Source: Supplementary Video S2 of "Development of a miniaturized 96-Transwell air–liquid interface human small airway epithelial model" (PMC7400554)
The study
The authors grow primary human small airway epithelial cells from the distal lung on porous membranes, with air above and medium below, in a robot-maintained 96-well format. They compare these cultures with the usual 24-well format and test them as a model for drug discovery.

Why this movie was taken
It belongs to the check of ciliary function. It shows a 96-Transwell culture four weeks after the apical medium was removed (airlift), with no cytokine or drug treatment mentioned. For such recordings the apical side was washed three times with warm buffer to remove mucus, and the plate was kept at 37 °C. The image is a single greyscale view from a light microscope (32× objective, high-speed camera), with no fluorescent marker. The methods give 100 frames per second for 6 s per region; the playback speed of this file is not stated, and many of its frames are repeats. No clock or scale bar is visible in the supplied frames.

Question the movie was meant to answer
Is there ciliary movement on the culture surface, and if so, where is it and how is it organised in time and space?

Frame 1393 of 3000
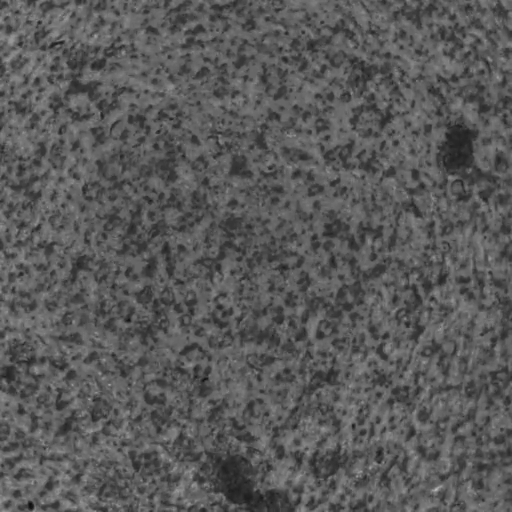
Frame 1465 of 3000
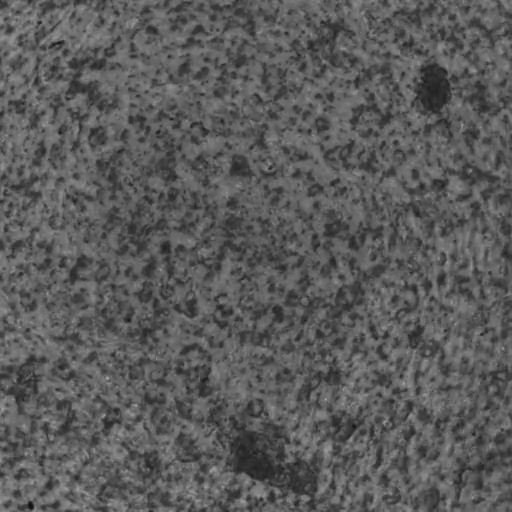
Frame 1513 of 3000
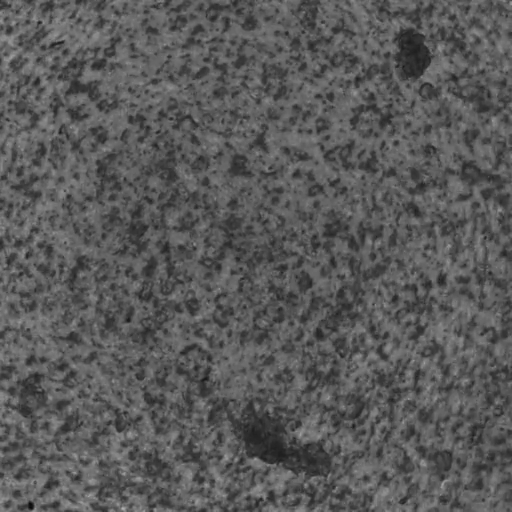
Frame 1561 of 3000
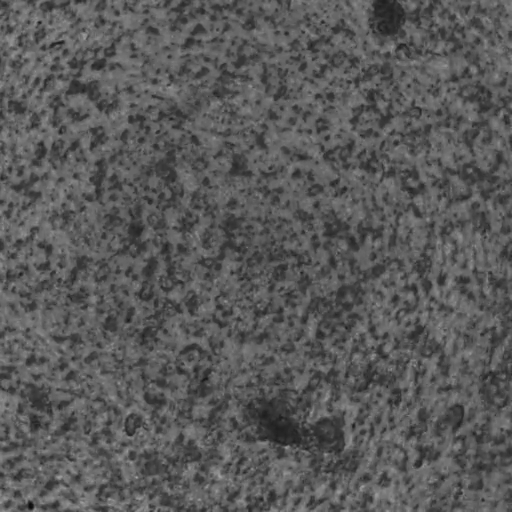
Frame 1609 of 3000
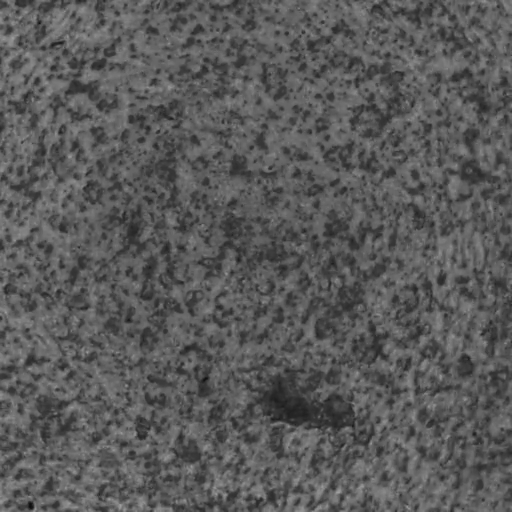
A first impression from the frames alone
The swirl's orbits look elongated along the ascending-descending direction, so it is rotation plus strain rather than a simple rigid disc. Seen, by eye estimate from the contact sheets: the aggregate's furthest point on the ascending flank lies about a third of a field width from the apparent centre, but its crest lies nearly half a field width away. The inner patch also passes closer to the centre on the flank than at the base. The dense mass on the outer flank follows an arc flatter than a circle about that centre. The aggregate moves about a third faster on the flank than over the crest, although it is farther from the centre at the crest. Inference: an elongated vortex squeezes streamlines on the flank and spreads them at the ends. This would explain part of the flank's speed and part of the slow base without weaker cilia there, and it weakens my earlier rigid-body reading. Stroke directions may form an oval rather than a circular pattern. The slowing of the whole stream after about frame 2000 is a confound.

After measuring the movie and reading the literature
The mucus whirlpool turns in ovals, not circles
In one movie of a lab-grown airway lining, material carried around a whirlpool follows oval paths about 1.3 times longer than wide, and one clump of two tested over most of an orbit moves fastest where its oval is narrowest.

What could not be tested comes first. No map of cilia direction exists for this field and no second motion movie exists, so the cause of the oval, and whether the strokes form an oval, remain open. Everything below is one swirl in one culture.

Loose material circulates counter-clockwise about a slow centre left of mid-field. The first reader judged by eye that orbits are ovals, and measurement agrees. One small patch, followed through about 300 degrees, traces an ellipse of 179 by 128 pixels; the ragged aggregate traces another of 256 by 195. Circles fit four to six times worse in both of the two long tracks. Dense velocimetry gives rotation plus strain with orbit aspect 1.30, long axis near vertical and almost no divergence; all six consecutive time blocks are elongated, 1.21-1.35. Linked small tracers give 1.27.

Three artefacts were tested. Centre drift cannot explain ovals present within each block. Planted rigid rotation came back as 1.00-1.01 and planted ovals were recovered. Squashed pixels are unlikely, because the aggregate keeps its length while turning from horizontal to vertical and the spectra are nearly isotropic; a few per cent of squash remains possible.

The interpretation is partly supported. The aggregate moves fastest where its oval is narrow; speed falls with distance (-0.73), and a constant oval reduces the misfit from 0.51 to 0.29, better than a circle with time-varying rotation, 0.44. Yet the right flank sped up and slowed locally as the aggregate crossed it, so timing has a share. The inner patch does not obey the oval speed rule (-0.35), and a locally fitted flow did not predict speeds better.

The slow base is the weakest part. Strain slows both ends of the oval equally. Velocimetry at 175 pixels has the base slower than the crest, and planted flow shows no such bias. That difference would need something else, such as weaker or differently directed cilia. But it is absent in the tracked patch (1.47 against 1.48) and nearer the centre it is absent or reversed, so the difference itself is uncertain.

The source paper uses the movie for beat frequency; the figures showing it plot nothing else, and the text read does not mention a swirl. Swirls on airway cultures are known and described as circular, often rigid, or modelled as axisymmetric; a simulation mentions an elliptical swirl. What is left as new is a measured oval in one small-airway field: a modest variant of a known phenomenon.

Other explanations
(a) Centre drift: centre moves from about (155,276) to (125-136,267-290), but all 6 blocks are elongated on their own. <5%.
(b) Non-square pixels: from memory the sensor is 1280x1024, and a squash would give 1.25 with vertical axis. Against: constant aggregate length on turning, near-isotropic spectra. A few per cent of squash is not excluded; single-frame texture in the core is 1.20 taller than wide, which goes the other way, though the same core in 5-frame averages is near 1.06 and cilia there may be oriented. About 5% that pixels explain most.
(c) PIV bias: planted rigid 1.00-1.01; tracks agree. <3%.
(d) Whole-field speed change: rotation with the aggregate removed goes 0.0083, 0.0085, 0.0094, 0.0107, 0.0101, 0.0091 per kf, so slowing after frame 2000 is about 15%. It bends no path and, added to the oval, makes the aggregate's fit slightly worse (0.290 to 0.315), but it helps the round mass (0.331 to 0.288).
(e) Regional ciliary drive (slow base, fast right flank): not excluded, and favoured by the crest-base difference in PIV. About 55%.
(f) Body size or height above the cilia: the patch differs from nearby PIV by -6% (crest) to +19% (left), so large bodies and small tracers are not interchangeable in speed. It cannot explain shared ovals.

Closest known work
Nearest: PMC5799192 (Khelloufi 2018, passages read): bronchial ALI cultures, circular beat order, circular mucus swirls, in many cases at constant angular velocity like a rigid body. Same: swirl on ciliated culture. Left as new: a measured oval, rotation plus strain, in one small-airway field. Its movies and figures were not viewed, so ovals there are not excluded.
PMC7242329 (Gsell 2020, long section read): swirl model with streamwise cilia alignment; swirl size, not shape, in what I read.
PMC4975472 (Vasquez 2016, passages): assumes axisymmetric swirl.
PMC12779159 (2025 simulation, passages): at one metachronal phase lag 'the swirl transforms into an ellipse'; simulated, other cause.
Loiseau et al. (cited there) not opened.

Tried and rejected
First PIV run returned nothing, probably a timeout (output missing). Field-averaged spectrum shows no clear beat peak, so no beat-strength map. Lag-3 PIV rejected for zero-motion bias. Lags 12-16, and some lag-8 windows, fail on the fast right side and a crest spot (false near-zero speeds). Spoke statistics from tracer linking rejected: few counts, slow or static detections; they gave base faster than crest (0.0082 v 0.0055 per kf at 80-120 px), opposite to PIV; PIV at 128 px also shows base equal to or above crest in the later blocks and overall (0.88 v 0.80). Ellipses on short arcs (round mass, inner A) not used. Static grain cannot separate oval from circle. Block linear flow as speed predictor did not work.

